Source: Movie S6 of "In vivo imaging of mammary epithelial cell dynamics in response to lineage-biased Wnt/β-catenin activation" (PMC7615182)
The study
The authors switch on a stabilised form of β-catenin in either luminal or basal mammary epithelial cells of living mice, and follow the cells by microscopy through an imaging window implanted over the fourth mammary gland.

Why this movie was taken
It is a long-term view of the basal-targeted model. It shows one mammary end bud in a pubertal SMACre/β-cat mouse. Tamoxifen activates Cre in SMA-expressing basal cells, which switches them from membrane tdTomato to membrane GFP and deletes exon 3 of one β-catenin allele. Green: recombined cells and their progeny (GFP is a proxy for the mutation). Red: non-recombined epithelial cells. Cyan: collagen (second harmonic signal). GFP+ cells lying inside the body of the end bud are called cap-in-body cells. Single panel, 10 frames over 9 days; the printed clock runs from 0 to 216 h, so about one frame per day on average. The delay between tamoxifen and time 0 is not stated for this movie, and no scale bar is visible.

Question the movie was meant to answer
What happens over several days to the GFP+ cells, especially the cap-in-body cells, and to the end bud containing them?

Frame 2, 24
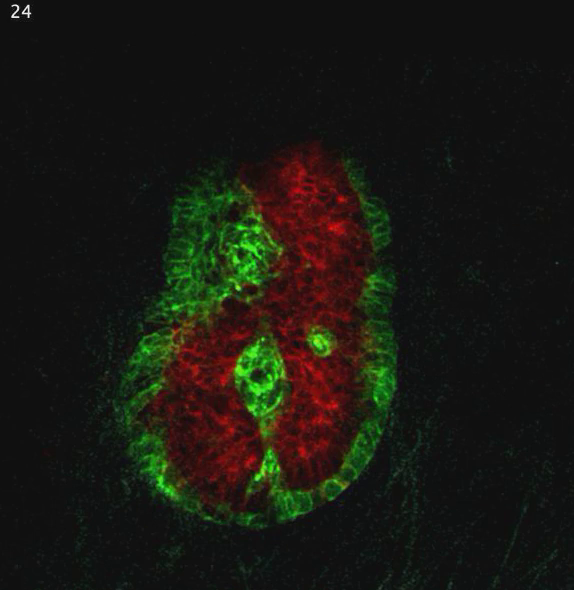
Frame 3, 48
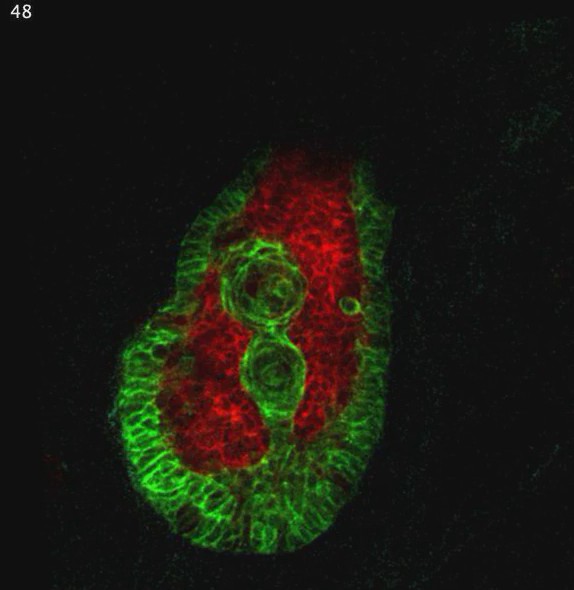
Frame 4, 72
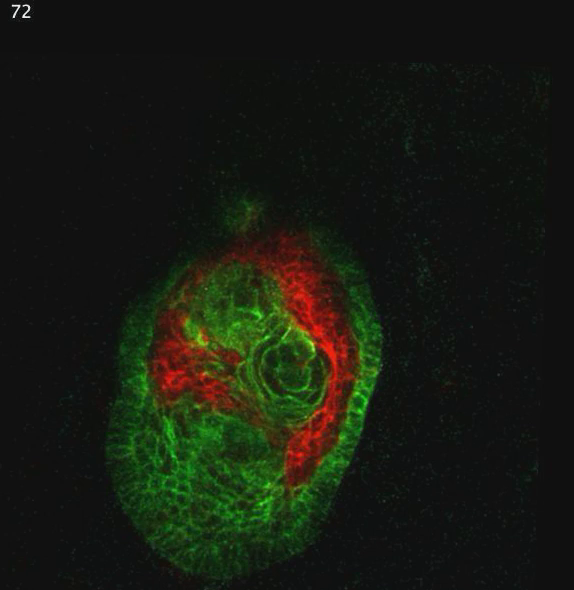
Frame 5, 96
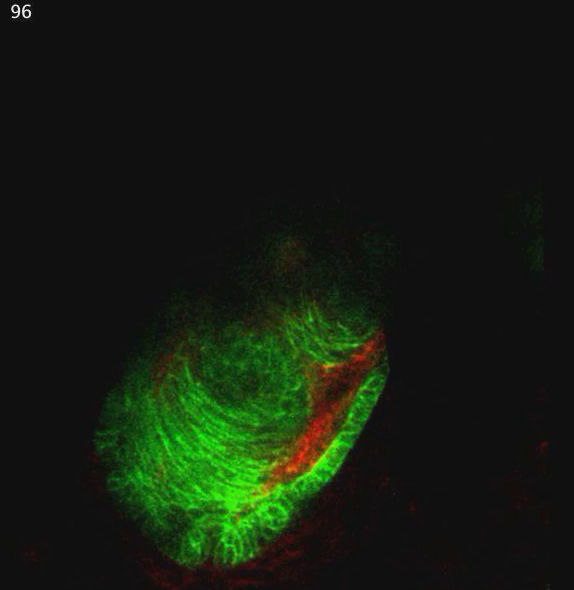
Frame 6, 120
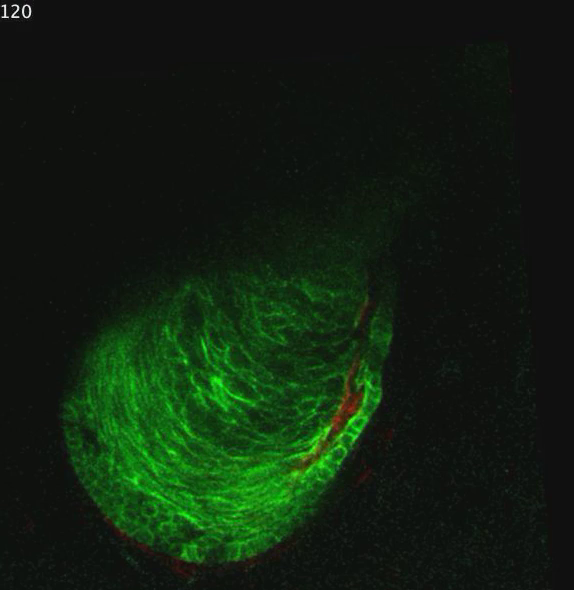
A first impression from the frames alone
The final whorled mass may come mainly from the tip cap layer rather than the cap-in-body nests. Seen: at 48 h the tip cap is several cells deep beneath two compact nests. At 72 h a broad polygonal GFP+ mass with a dim patch fills the tip, separate from the small whorl. At 96 h the large arcs lie in that tip territory and run roughly parallel to the tip rim, with smaller arcs nearer the neck. At 120 h small rim cells lie directly outside the lamellae. Inference: a cap layer that stratifies inward could build most of the mass, with the nests merged, displaced or left as minor contributors. This would change the answer about the fate of cap-in-body cells. Shifted planes could produce the same sequence.

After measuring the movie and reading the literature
Thickened bud-tip cap may help build the whorl
In the one mutant mouse mammary end bud filmed, the outer layer of cells at the tip thickens and then occupies the place where a large layered mass appears, so that mass may not come only from the small internal clumps the authors credit, but one view per day cannot show which cells made it.

What is missing comes first: this is one end bud, seen once a day, with no cell followed. Which cells made the mass cannot be tested here.

A mammary end bud normally has one layer of cap cells over a body of luminal-type cells, with some cap cells inside the body. After b-catenin stabilisation in basal cells, the authors report that surviving cap-in-body cells expand into squamous-like nodules, citing this movie. The first reader proposed the tip cap instead.

The observation holds in 1 of 1 end bud. Tip GFP+ depth goes from 44 px (0 h) and 27 (24 h) to 82 (48 h) and 156 (72 h), while the right flank stays at 28-35 px. Membranes near the tip rim are radial at 48 h, weakly ordered at 72 h and rim-parallel at 96-120 h, though deeper arcs at 96 h are not. Part of the thickening is cell elongation.

For a cap contribution: the two nests do not measurably grow from 48 to 72 h (ratio 1.02, range 0.71-1.40 when outlines are varied), while the tip is already mostly green.

Against the cap as main source: the 96 h tip arcs curve around a point that maps 19 px from the midpoint of the nests and 79 px from the dim tip patch, using three hand-picked landmarks. One common centre fits the lamellae much better than the rim (0.75 v 0.13). Red cells lie between mass and rim at lower right until 144 h. Green area falls slightly from 72 to 96 h while red drops threefold, so the switch to a green bud is mostly loss of red from view, in an interval when tilt or plane also changed. I had argued that nests would need fivefold growth in a day; excluding the rim, 2.0- to 2.7-fold is enough, which they might reach.

The sources also merge. A green stalk joins nest and tip cap at 24 and 48 h, and in Movie S5 one cluster detaches beside the rim.

The paper's later images divide too. Fig S6C shows a lamellar mass inside a K8+ layer, as internal growth would give. Fig 5C and Fig S6E show layered lesions with a K5+ or Ki67+ edge, as a feeding rim would give. Fig 2K prints these frames without describing the cap, and fused lesions were not measured.

A cap-derived shell around a nest core fits most of this, but is inference. Multicolour labelling with full stacks every few hours from 36 to 100 h would decide.

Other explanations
1. NEST EXPANSION, the authors' reading (about 30% as main source). For: two largest internal clusters total about 4,400 px at 0 h and the nests 10,216 at 48 h; arcs centre on the nest pair; red strip between mass and rim; Fig S6C. Against: flat nest area 48-72 h. My earlier argument that a fivefold one-day rise would be needed was too strong because it counted the rim: green deeper than 30 px (45 px) at 96 h is 29,136 (21,298) px, so the nests would need about 2.0- to 2.7-fold in a day, still fast against about 3.3-fold in three days in Fig 2J but not excluded, especially with growth or fusion out of plane.
2. CHANGED PLANE OR TILT as main cause of the apparent switch at 72-96 h (about 20%). For: channel registrations disagree, blur, hand-selected sub-stacks, and red falls threefold while green does not rise. A grazing cut through the cap would look deep and polygonal. Against: tip depth is already raised at 48 h in a sharp view, with the flank unchanged.
3. NOT SEPARATE SOURCES (compatible with all). A green stalk joins the lower nest to the tip cap at 24 and 48 h, the 24 h upper nest is continuous with the thick left cap, and in S5 1 cluster separates beside the rim.
4. LOSS OR DISPLACEMENT OF RED CELLS. Explains most of the rise in green fraction to 96 h, not the orientation sequence.

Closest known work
PMC7615182 (source, opened): nearest. Same end bud, same frames; mass credited to cap-in-body cells. Basal-layer budding, squamous layering and proliferating rims are already shown. Left as new: only the question of how much the tip cap contributes to the end-bud mass, and the measured tip thickening and orientation sequence in 1 end bud.
PMC5488158 (opened in passages): cap normally one cell layer; cap cells enter the body; Slit2/Robo loss gives cap invagination. No b-catenin whorl.
PMC4176121 (opened in passages): K5-driven N-truncated b-catenin gives basal, SMA-negative hyperplasia and tumours with squamous areas; months, no live imaging.
PMC8217050 (opened, keyword passages): intravital imaging; cites cap cell flux toward the luminal region.
PMC5219933 (search opening only): not used as evidence.

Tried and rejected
Withdrawn: the fivefold-in-a-day argument against nests (corrected to 2.0- to 2.7-fold). First rim-thickness script gave unusable values from 96 h and crashed; replaced by green-only outlines and rays. Whole-bud centre at 48 h fits poorly (0.35), as expected with two nests; a synthetic ring pattern was recovered exactly. The idea that the dim 96 h core is the 72 h dim tip patch is disfavoured by the landmark map. Rigid registration cannot separate rotation from a new plane. Searches for a published cap-layer origin of b-catenin whorls found none in openly licensed titles and abstracts.

